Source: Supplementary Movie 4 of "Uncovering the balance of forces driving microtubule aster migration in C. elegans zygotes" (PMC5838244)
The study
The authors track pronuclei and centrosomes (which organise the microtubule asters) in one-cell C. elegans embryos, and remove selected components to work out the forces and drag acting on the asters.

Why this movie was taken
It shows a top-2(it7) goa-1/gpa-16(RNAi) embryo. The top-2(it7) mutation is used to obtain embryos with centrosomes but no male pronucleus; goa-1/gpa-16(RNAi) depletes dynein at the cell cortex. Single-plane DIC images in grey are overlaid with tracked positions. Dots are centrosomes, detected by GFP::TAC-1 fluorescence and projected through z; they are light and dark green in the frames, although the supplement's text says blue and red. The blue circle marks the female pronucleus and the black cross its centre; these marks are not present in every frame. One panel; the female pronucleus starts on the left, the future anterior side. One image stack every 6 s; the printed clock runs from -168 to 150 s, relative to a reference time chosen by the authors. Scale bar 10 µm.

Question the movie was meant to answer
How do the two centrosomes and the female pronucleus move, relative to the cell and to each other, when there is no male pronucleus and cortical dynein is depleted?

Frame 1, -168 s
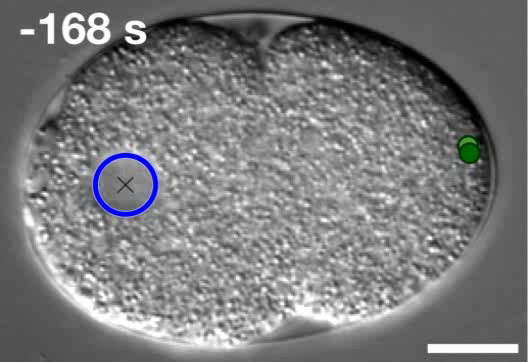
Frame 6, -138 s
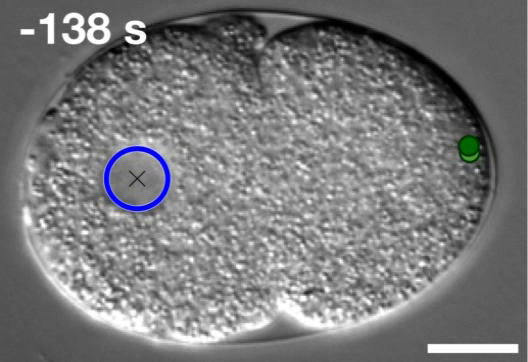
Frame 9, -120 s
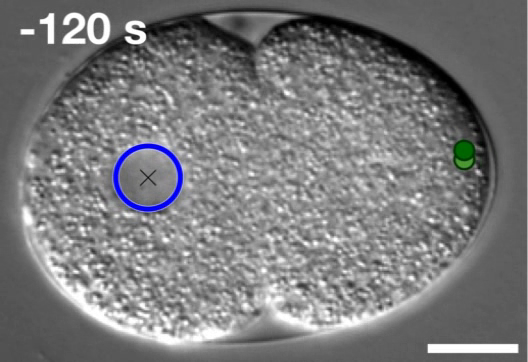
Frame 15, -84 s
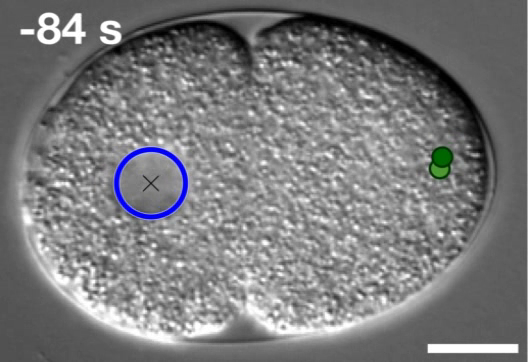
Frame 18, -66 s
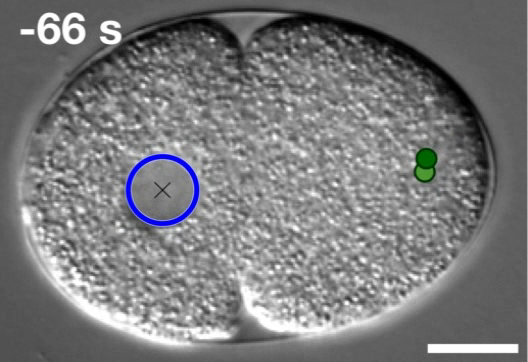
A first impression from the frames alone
The furrow starts tilted, perpendicular to the off-axis centrosome line, and both straighten together. Seen: at -168 s the centrosomes lie about 3 µm to one side of the long axis. The two clefts are not opposite each other: the cleft on the far side sits about 4 µm more posterior. By contact-sheet estimate the furrow is tilted about 8°, and the line from centrosomes to cell centre is tilted about 7° in the matching sense, so they are nearly perpendicular. By about -90 to -66 s the lagging cleft has travelled roughly 5-6 µm anteriorly and the furrow is nearly transverse. Over the same period the centrosome pair moves nearly 2 µm toward the long axis, mostly between -108 and -72 s; its lateral position then holds while axial movement speeds up. Known: convergence of the polarity axis with the long axis is described in normal zygotes and linked to cortical flow and the furrow. Inference: the centrosomes set an oblique polarity axis that is corrected here without a male pronucleus and with cortical dynein depleted, so neither a sperm nucleus nor strong cortical pulling would be needed. The notes treat cleft shifts only as general remodelling.

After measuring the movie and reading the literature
Tilted furrow straightens before centrosomes reach midline
In one worm embryo without a sperm nucleus, a temporary furrow starts tilted and straightens about half a minute before the centrosomes drift towards the midline; in two of three other embryos, all of other genotypes, the furrow tilts the opposite way from what centrosome position would predict.

The cause proposed by the first reader, an oblique polarity axis set by the centrosomes and corrected without a sperm nucleus or strong cortical pulling, cannot be tested directly here. There is one embryo of this genotype, no polarity marker, no depth information and no flow measurement. The indirect test available, whether the furrow tilts to match the centrosomes in other embryos, fails in two of three.

What is seen is partly as described. The shell does not drift. At -168 s the pseudocleavage furrow is tilted 8.2° in the image, and the line from cell centre to centrosomes is tilted 8.3°, so the two are almost perpendicular. The far cleft then moves about 6.8 µm anteriorly, against 2.4 µm for the near one, and the furrow becomes transverse in the image by -102 s. An automatic measure of the far pocket gives the same timing.

The two do not straighten together. The centrosomes hardly move sideways before -132 s. The furrow leads by 33 s, with a range of 10 to 51 s under simulated tip error. At -102 s the angles are 0.2° and 6.9°; at -66 s, 0° and 5.4°. My earlier impression that tilt reverses is withdrawn: it depends on whether the shell's long axis is taken from moments or longest diameter.

In Movie 2 the initial tilt has the predicted sign, and tilt and offset both fall late. In Movies 1 and 3 the sign is opposite, and in Movie 3 the centrosomes remain 3.6 µm off-axis through -60 s. These embryos have other genotypes, so they count against a general rule, not decisively against this case.

The best-supported, but inferred, account is unequal movement of two clefts plus a largely separate centrosome drift. Evidence against it is the close initial match, Movie 2, and a sideways drift larger than straight homing to the centre. Furrow-led convergence also fits the order of events. Rolling is disfavoured only weakly: granules show no matching sideways motion, but the measure is coarse, and the female pronucleus also shifts sideways.

The source paper shows this embryo in Fig. 4a but plots only A-P motion; I opened Figs 1-4 and Supplementary Fig. 5. The nearest paper opened, PMC13630317, already describes axis convergence and cites a furrow mechanism. What is left as new is a description of one embryo. I put the convergence reading at about 25%, the full novel case at 14%, and interest low.

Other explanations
1) Late axis convergence, about 25%: off-axis centrosomes set an oblique polarity axis, the furrow turns to its shortest circumference, centrosomes follow. For: initial match, furrow leading, known mechanism, Movie 2. Against: perpendicularity lost by -102 s; sign wrong in 2 of 3 sister embryos; convergence is described during polarising flow, earlier than the furrow's peak. Polarity and flow untested. 
2) Whole cytoplasm rolling about the long axis or through focus, about 12%. For: centrosome marks are z-projections over a single DIC plane; the female pronucleus also moves sideways (-0.4 µm, -1.1 µm at -114 s, +0.1 µm at -60 s, +0.4 µm at -42 s), the later part in the same direction as the centrosomes. Against: posterior-centre granules show 0 to -1 px per 6 s, not the +1.5 px needed; a rigid roll would shrink both angles together. Granule measure is weak: whole pixels, correlations 0.31-0.37 against 0.67 in the control. Some posterior-lower windows show +1 px. Not excluded. 
3) Measurement artefact, about 8%: stage drift excluded. Choice of axis changes absolute angles and any apparent reversal, but not the image-frame change. Tip placement by hand was not blind.

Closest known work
PMC13630317 (opened in passages): nearest. Describes axis convergence: after lateral symmetry breaking the centrosomes and posterior domain move to the nearest pole; it reports that Bhatnagar et al. 2023 (Current Biology; not found in PMC, not opened) predict a furrow turning perpendicular to the long axis. Same: oblique boundary becoming transverse, centrosomes moving towards the axis. Differs: lateral triggers, polarity markers, earlier stage, control embryos. 
PMC6417861 (opened in passages): PAR-2 domain relaxes to the nearby pole after lateral sperm entry; no furrow-tilt measure seen. 
PMC6985163 (opened in passages): reaction-diffusion account of long-axis polarity; no furrow test seen. 
PMC7848089 (opened, no matching passage). 
PMC3510043 (abstract only): variable centrosome position with polarity defects. 
Left as new: only the tilt and timing description of one embryo in this genotype; no retrieved paper gives it.

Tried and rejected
Apparent reversal of furrow tilt: dropped, because it depends on how the long axis is defined. Stage drift: rejected. Automatic near-cleft apex: unreliable because of blebs; far side usable. Bulk roll: not supported by granule correlation, but that test is weak. Straight homing of centrosomes: too small for the sideways shift. Perpendicular-furrow rule: right sign in 2 of 4 embryos including this one. Error simulation of the lag: above zero in 99.8% of draws at 5 px tip error and 97.7% at 10 px; it treats errors as independent and covers one embryo only.

